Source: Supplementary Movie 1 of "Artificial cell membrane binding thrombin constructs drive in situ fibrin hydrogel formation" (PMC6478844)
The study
The authors make modified versions of bovine thrombin, the enzyme that turns fibrinogen into fibrin, with the aim of displaying active enzyme on the surface of human bone-marrow mesenchymal stem cells (hMSCs). They test how the constructs interact with cells and whether the cells tolerate them.

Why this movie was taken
It follows two rhodamine-labelled constructs on living hMSCs in a 2D culture. Magenta is rhodamine-labelled thrombin. Top panel: [rh_sc_thrombin][ox890], thrombin made positively charged (supercationic, "sc") and then coated with the polymer surfactant ox890. Bottom panel: rh_sc_thrombin, the supercationic thrombin without surfactant. In the paper's labelling protocol, cells are incubated with 1 µM construct for 20 min and washed before imaging; the exact delay before the first frame is not given. Widefield fluorescence, one image every 10 min for 6 h, clock printed in the frames (0 to 360 min). Scale bars 100 µm.

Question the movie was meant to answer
Where is the labelled thrombin in each panel, and does its distribution or signal change over the hours after labelling?

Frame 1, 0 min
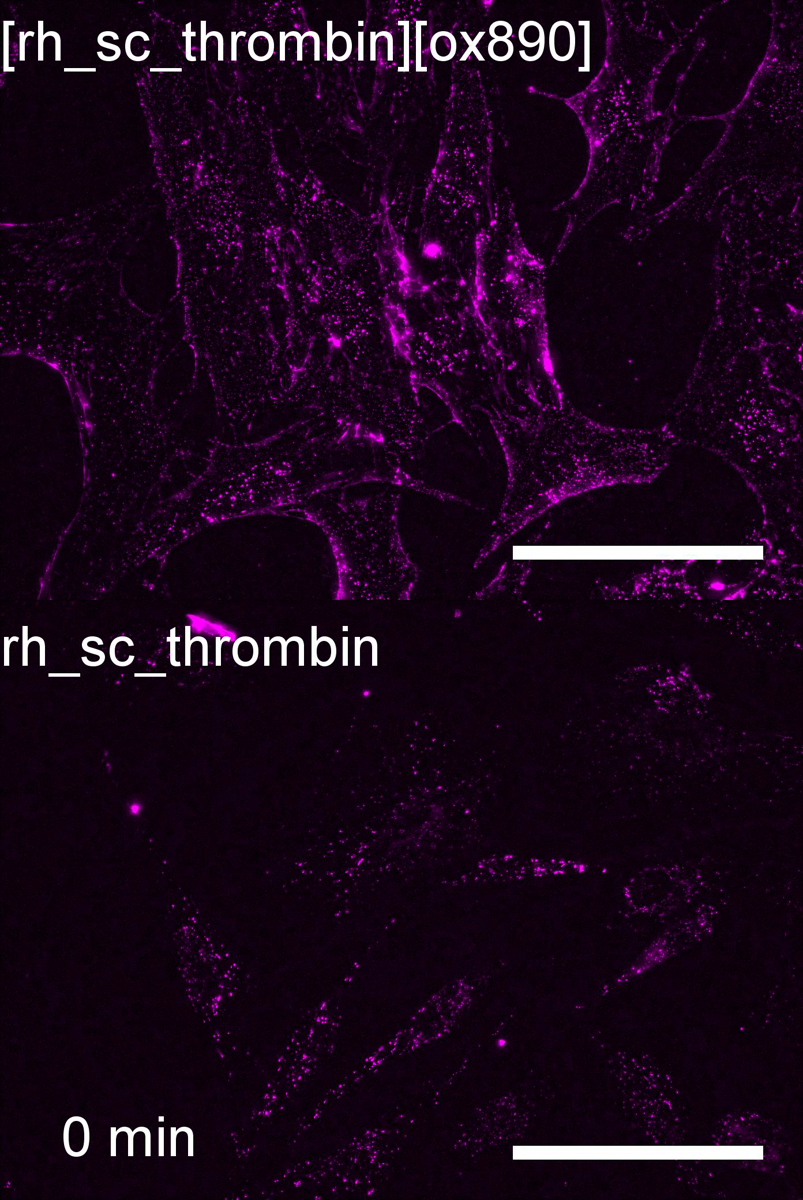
Human mesenchymal stem cells, spread and spindle-shaped on a flat substrate, are carrying rhodamine-labelled thrombin after a short loading and wash. Their surface is a lipid membrane under a negatively charged glycocalyx rich in heparan sulfate, where positively charged proteins generally bind and are then often endocytosed toward lysosomes. The surfactant coat probably adds a hydrophobic anchor that can embed in the membrane. The movie tests whether that coat keeps thrombin at the surface, against the cell's constant membrane turnover.

The two populations already differ. Cells given the coated construct are decorated over their whole extent: thrombin traces their margins, thin processes and cell-cell borders, with fine puncta across the cell bodies, while cell-free areas stay dark, so binding is cell-selective. Margins look especially bright partly because widefield sums signal through steep or overlapping membrane. Cells given uncoated thrombin show little outline, only dimmer puncta clustered over the cell bodies, some around a dark, nucleus-like area. This suggests that much of it is already in endosomes, taken up during loading or before imaging began.

Some puncta on the coated cells could be early endosomes or surface clusters; this view cannot separate them. Rhodamine reports where the label is, not whether the enzyme is active.

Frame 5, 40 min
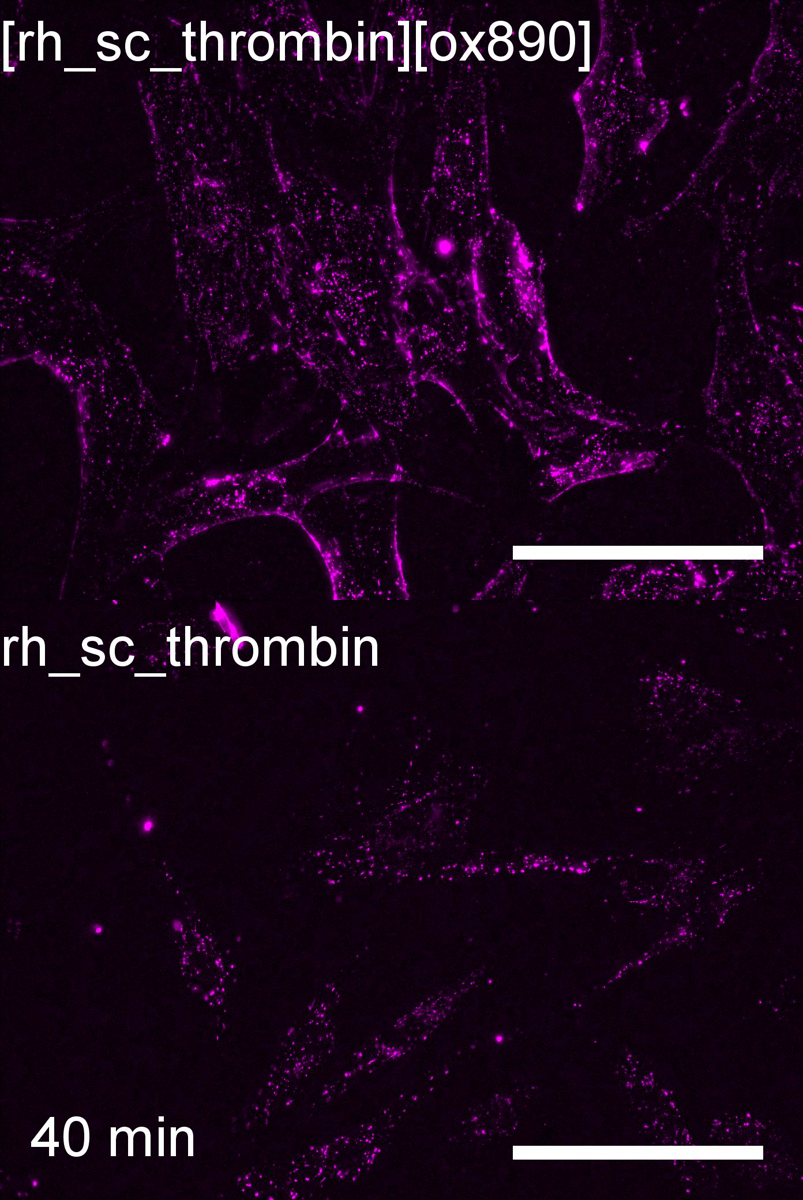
The coated cells are still wearing thrombin at their surface while they crawl and retract, and they are probably starting to internalise some of it. One cell pulled in a long trailing process within the first 10 min, another lost thin arms toward its neighbours, and the edge of the central group withdrew, opening a gap. Labelled margins survive these shape changes, so most of the construct travels with the membrane. Some stays behind: by 40 min faint patches remain in the vacated gap, and a thin process reaching out from the lower cells has dimmed to a fixed, beaded thread, probably a retraction fibre or membrane remnant.

Over the cell bodies, the fine speckle becomes coarser, with larger, brighter puncta, clearest in the lower cells by 30 to 40 min. Endosome fusion would do this, but so could surface clustering or cell shrinkage concentrating the label.

Cells given uncoated thrombin keep dim puncta that shift as the cells move, with no outline appearing, which fits earlier uptake. Retraction may be ordinary motility; thrombin receptor signalling through RhoA is possible but untested here, since the uncoated cells' edges are hardly visible.

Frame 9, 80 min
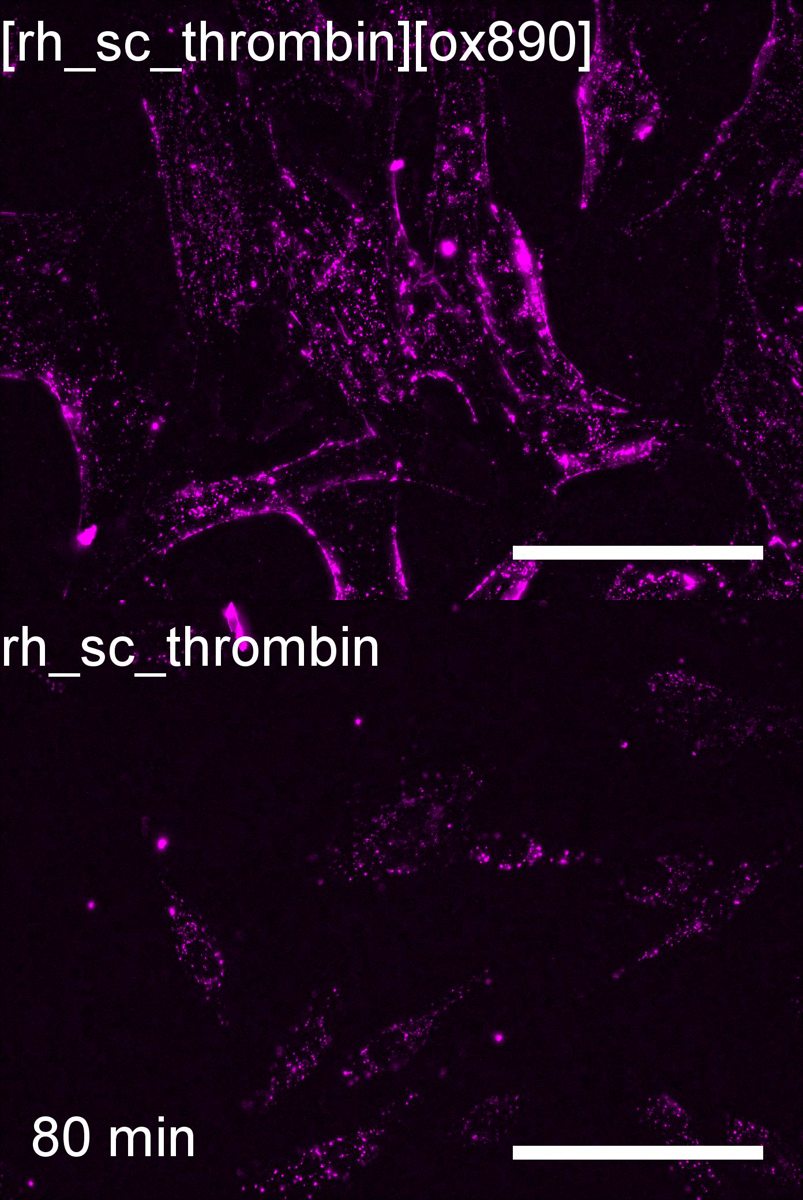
The coated cells still hold thrombin at their edges while more of it gathers into puncta, so surface retention and probable uptake now run side by side. Margins of the lower cells stay continuously labelled through 80 min, whereas bodies in the central group carry fewer fine specks and more large, bright spots, some in short rows along the cell axis. Endosomes moving on microtubules, or surface clusters aligned with the cytoskeleton or membrane folds, could give those rows. The central group keeps withdrawing: by 60 min its lower edge has formed a deeper concave gap and largely parted from the cells below, taking most of its label with it and leaving faint, fixed patches.

Cells given uncoated thrombin now show puncta surrounding dark, nucleus-like ovals, clearest in the leftmost cell. In another, a row of puncta about 50 µm long shortens to about 40 µm and widens into an oval band between 60 and 80 min. The ovals strengthen the case for endosomes, which dynein typically carries toward the nucleus. The row probably changes as its narrow cell shortens and broadens, carrying its endosomes along. Their signal seems slightly weaker, but bleaching or focus could explain that.

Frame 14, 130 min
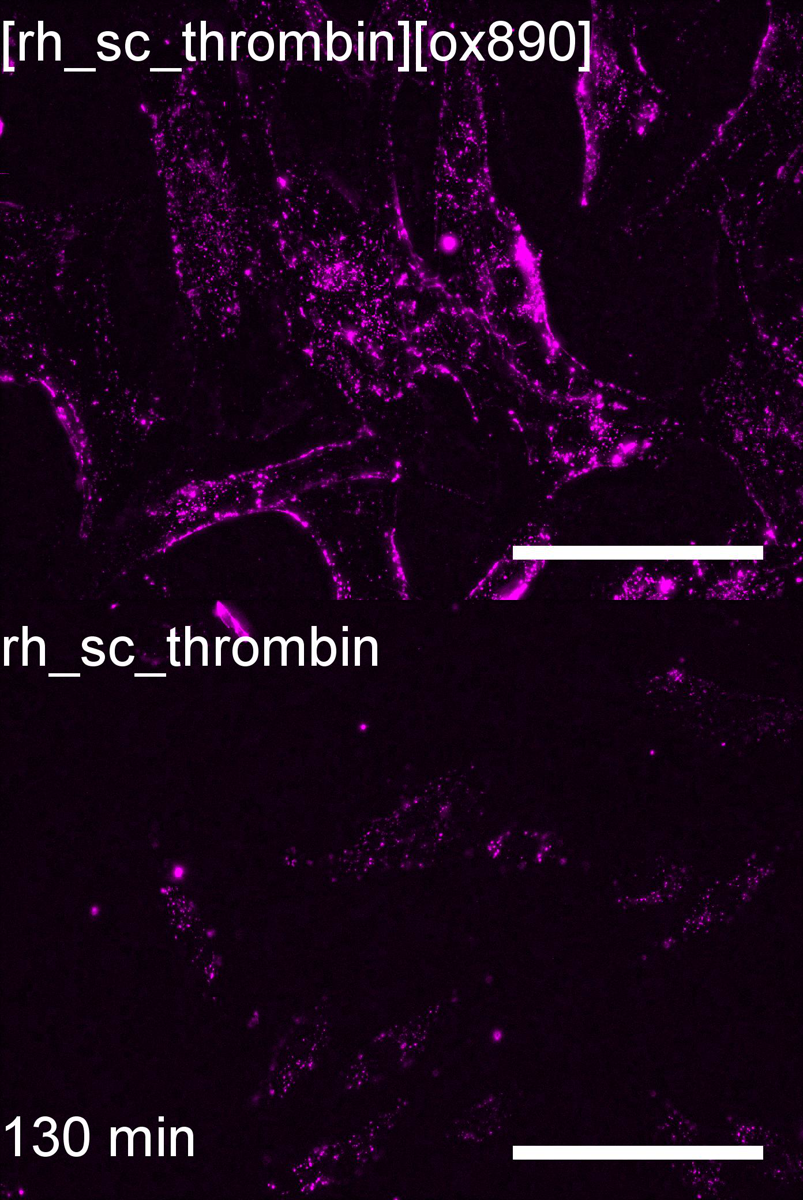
The coated cells are shifting thrombin from continuous surface outlines toward puncta, now mainly by reorganising label, since the central group's withdrawal has nearly stalled. In the central cells, the arched edge and the smooth, bright lower margin thin and break into beads and clumps, gradually from about 100 min. In the cell at the group's pointed end, puncta already border a dark, nucleus-like oval on several sides from about 80–110 min, and puncta gather over one central cell body into a dense patch. This fits endocytosis followed by transport toward the cell centre, though membrane clustering or edge ruffling could also fragment an outline. Cells and even stretches of one edge differ: the long concave margin of the lower cells loses about a third of its signal at the bend by 100 min, while its stretch along the lower-left cell stays bright, and the upper-left cell keeps its fine speckle.

Cells given uncoated thrombin still gain no outline. The leftmost cell's ring narrows into a broken string between about 90 and 110 min, probably as the cell narrows or turns, while the former row of puncta spreads around a dark oval by 110–130 min. Their signal falls further; degradation, recycling, bleaching and focus remain indistinguishable.

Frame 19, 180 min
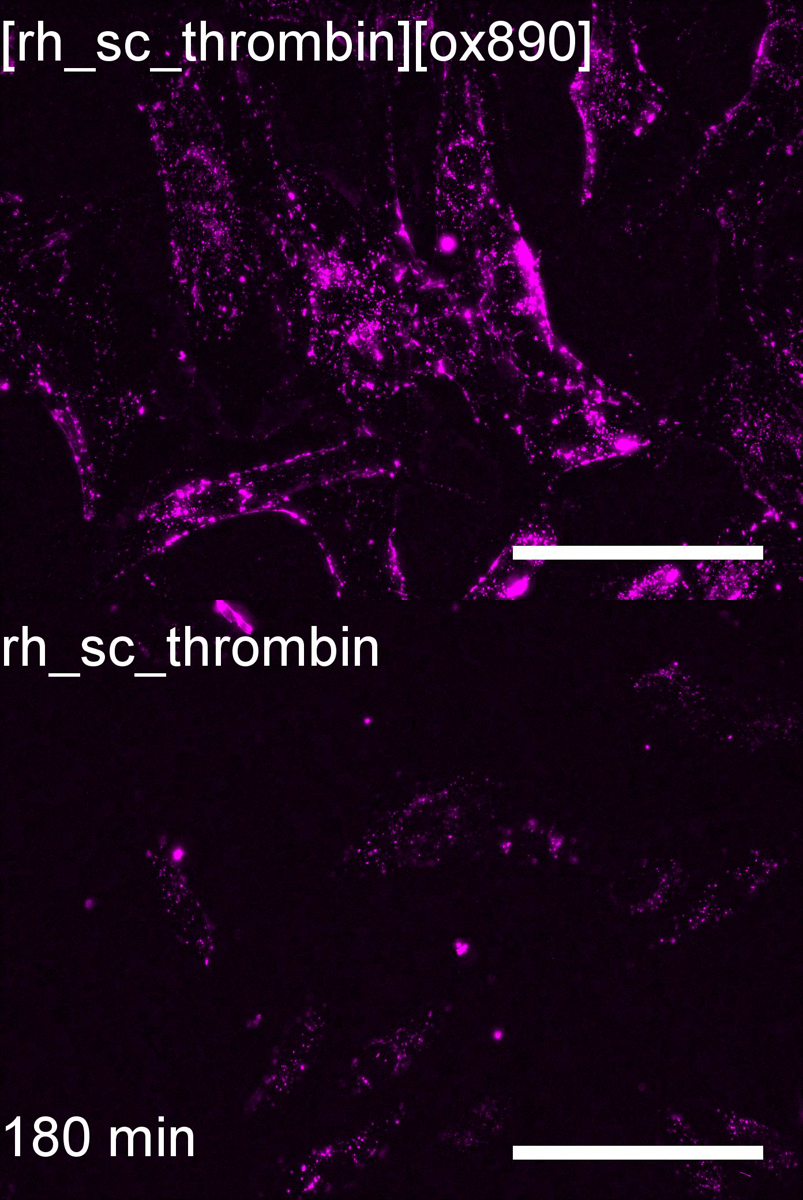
Cells carrying the coated construct keep gathering thrombin around what look like nuclei, which strengthens the case that part of it has been internalised. In the upper-left cell, which had kept an even, fine speckle, puncta become coarser and line a dark oval from about 150–160 min; the narrow cell above the central group forms a similar ring. The pointed-end cell's oval is darker and better bordered by 150 min, the lower-left cell now has one too, and the central cell's specks have drawn into two dense patches. Endosomes moving inward and fusing or maturing into late endosomes and lysosomes would do this, although without a nuclear or lysosomal marker, surface label remains possible. Cell-to-cell differences may therefore partly reflect timing.

Some surface label persists: the lower cells keep long margins, though more beaded. The far-left cell loses label from the upper part of its arched edge, but the rest stays a bright ribbon whose tip begins to withdraw. At the central group's pointed end, scattered clumps condense into one bright tip, probably through local retraction.

Uncoated cells still show only dim puncta, some ringing a dark oval in the central cell, the same arrangement with far less label and no outline. Their leftmost cell has turned back and is moving the other way, its rear end advancing about 13 µm.

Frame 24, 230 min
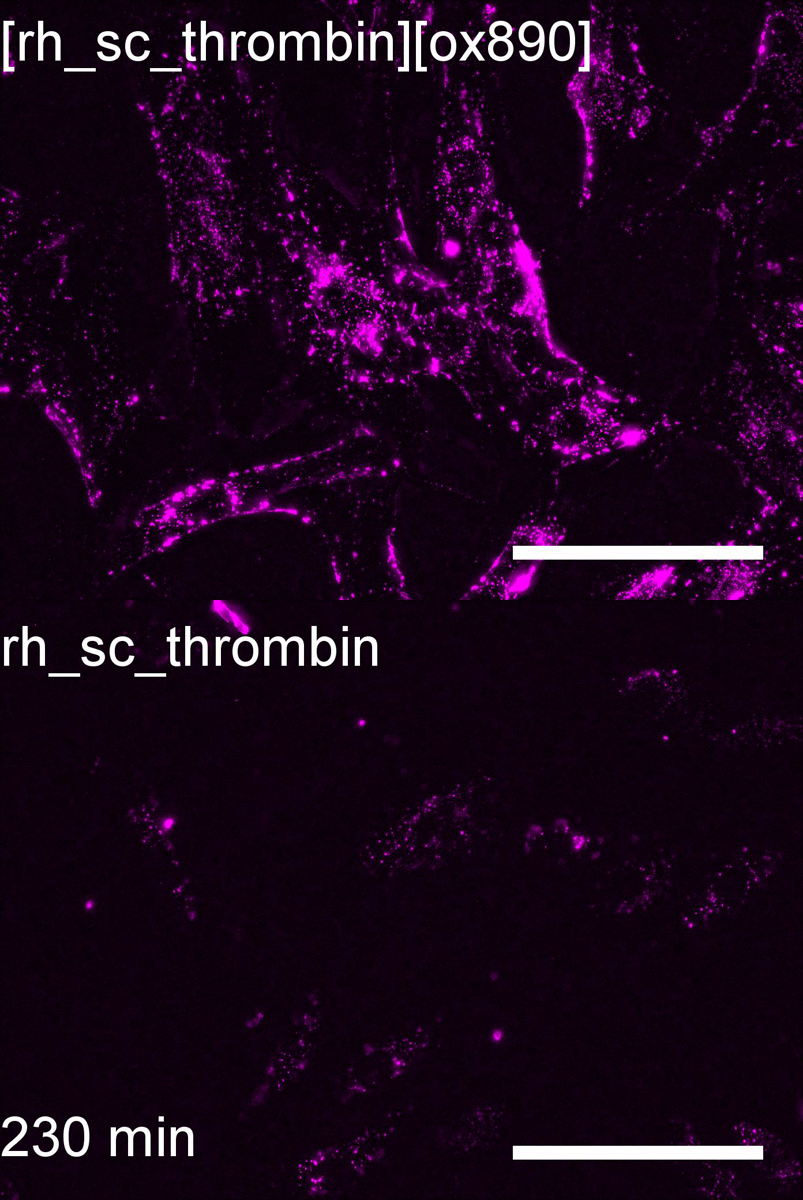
The coated cells hold more of their thrombin in compact, centrally placed clusters, as expected if endosomes keep delivering it to late endosomes and lysosomes near the nucleus. The central cell's two dense patches brighten but take in only slightly more of its label, so most of that gathering was done earlier. By 220–230 min, puncta in the cell at the group's pointed end border their dark, nucleus-like oval on all sides, and those in the lower-left cell keep lining a similar one. The upper-left cell keeps an arc of puncta to 220 min that is harder to see at 230 min, which cell movement or focus could explain.

Surface-like label is still present but patchy. The lower cells' long margins are increasingly beaded, and the far limb of their concave arch is interrupted with little shape change, so membrane turnover seems more likely than retraction there, although surface clustering remains possible. In the far-left cell, by contrast, the labelled edge keeps its brightness while its tip withdraws, so retraction shortens that outline.

Cells given uncoated thrombin keep dim puncta and gain no outline. The leftmost cell crawls on, its rear advancing about 14 µm, while its puncta split into a larger forward group and a sparse rear one, probably parted as the cell changes shape.

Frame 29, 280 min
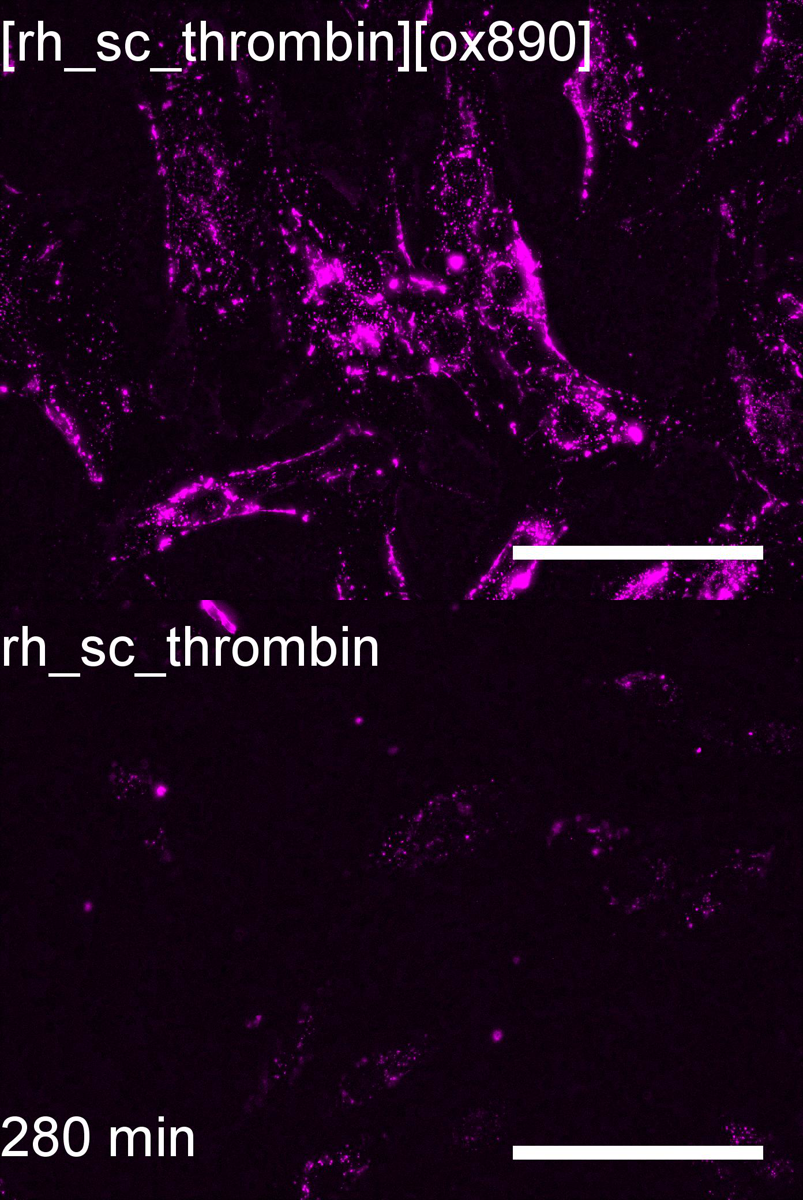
The coated cells are collecting more of their thrombin around their nuclei, and because several cells now share this arrangement, internalisation and delivery to late endosomes or lysosomes look increasingly likely. In the cell at the group's pointed end, puncta tighten into a clear ring around a dark, nucleus-like oval, sharpest by 270 min. A second ring emerges beside the group's thick, bright margin by 270–280 min, and the lower-left cell's oval becomes more closely encircled. The upper-left cell's ring is visible again, so its earlier fading probably reflected focus or movement rather than dispersal. A focus shift could also exaggerate how crisp the rings now look.

Clearance from the edge is still incomplete and uneven: the group's thick margin stays strongly labelled, and the lower-left cell keeps one bright, continuous edge, while its opposite edge is broken into dashes and the far limb of the arch has nearly lost its label. The far-left cell's labelled tip continues to withdraw.

Cells given uncoated thrombin gain no outline. Their sparse puncta still partly ring dark ovals but are fainter, which could be degradation, recycling, bleaching or drifting focus; the leftmost cell's rear moves up another 20 µm or so.

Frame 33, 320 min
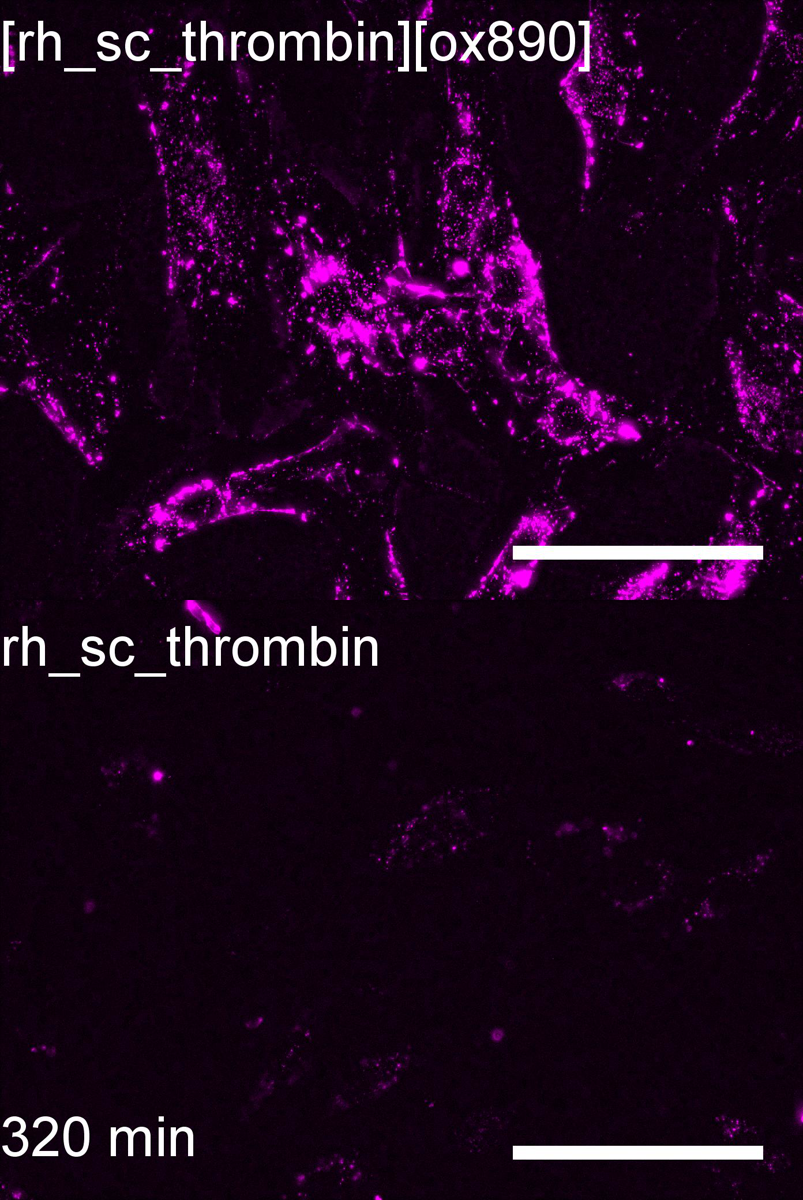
The coated cells keep redistributing thrombin, and the process has become slow and local. Their signal rises by about a fifth over these 40 min, but the faint remnants left on the substrate brighten as well, so illumination, focus or display may contribute and extra binding cannot be inferred. The central group's thick margin, the most persistent surface-like store there, changes from a smooth strip at 280 min to a clumpier, ragged band by 320 min. Its membrane label is probably clustering or being internalised, though ruffling could also roughen it. The rings around nucleus-like ovals persist, including the tight one in the pointed-end cell, which fits label held in late endosomes or lysosomes.

Surface-like label has not gone: the lower-left cell's long edges remain traced, with little further loss, while the far-left cell's labelled edge shortens further. Within the group, a short bright streak lengthens and meets the process above it by 310–320 min, perhaps at a shifting cell-cell contact or membrane fold.

Cells given uncoated thrombin gain no outline and hold a steady, weak signal to 310 min. The sudden dimming at 320 min is probably defocus, since stationary bright particles in the same field blur with it, and says little about degradation or recycling.

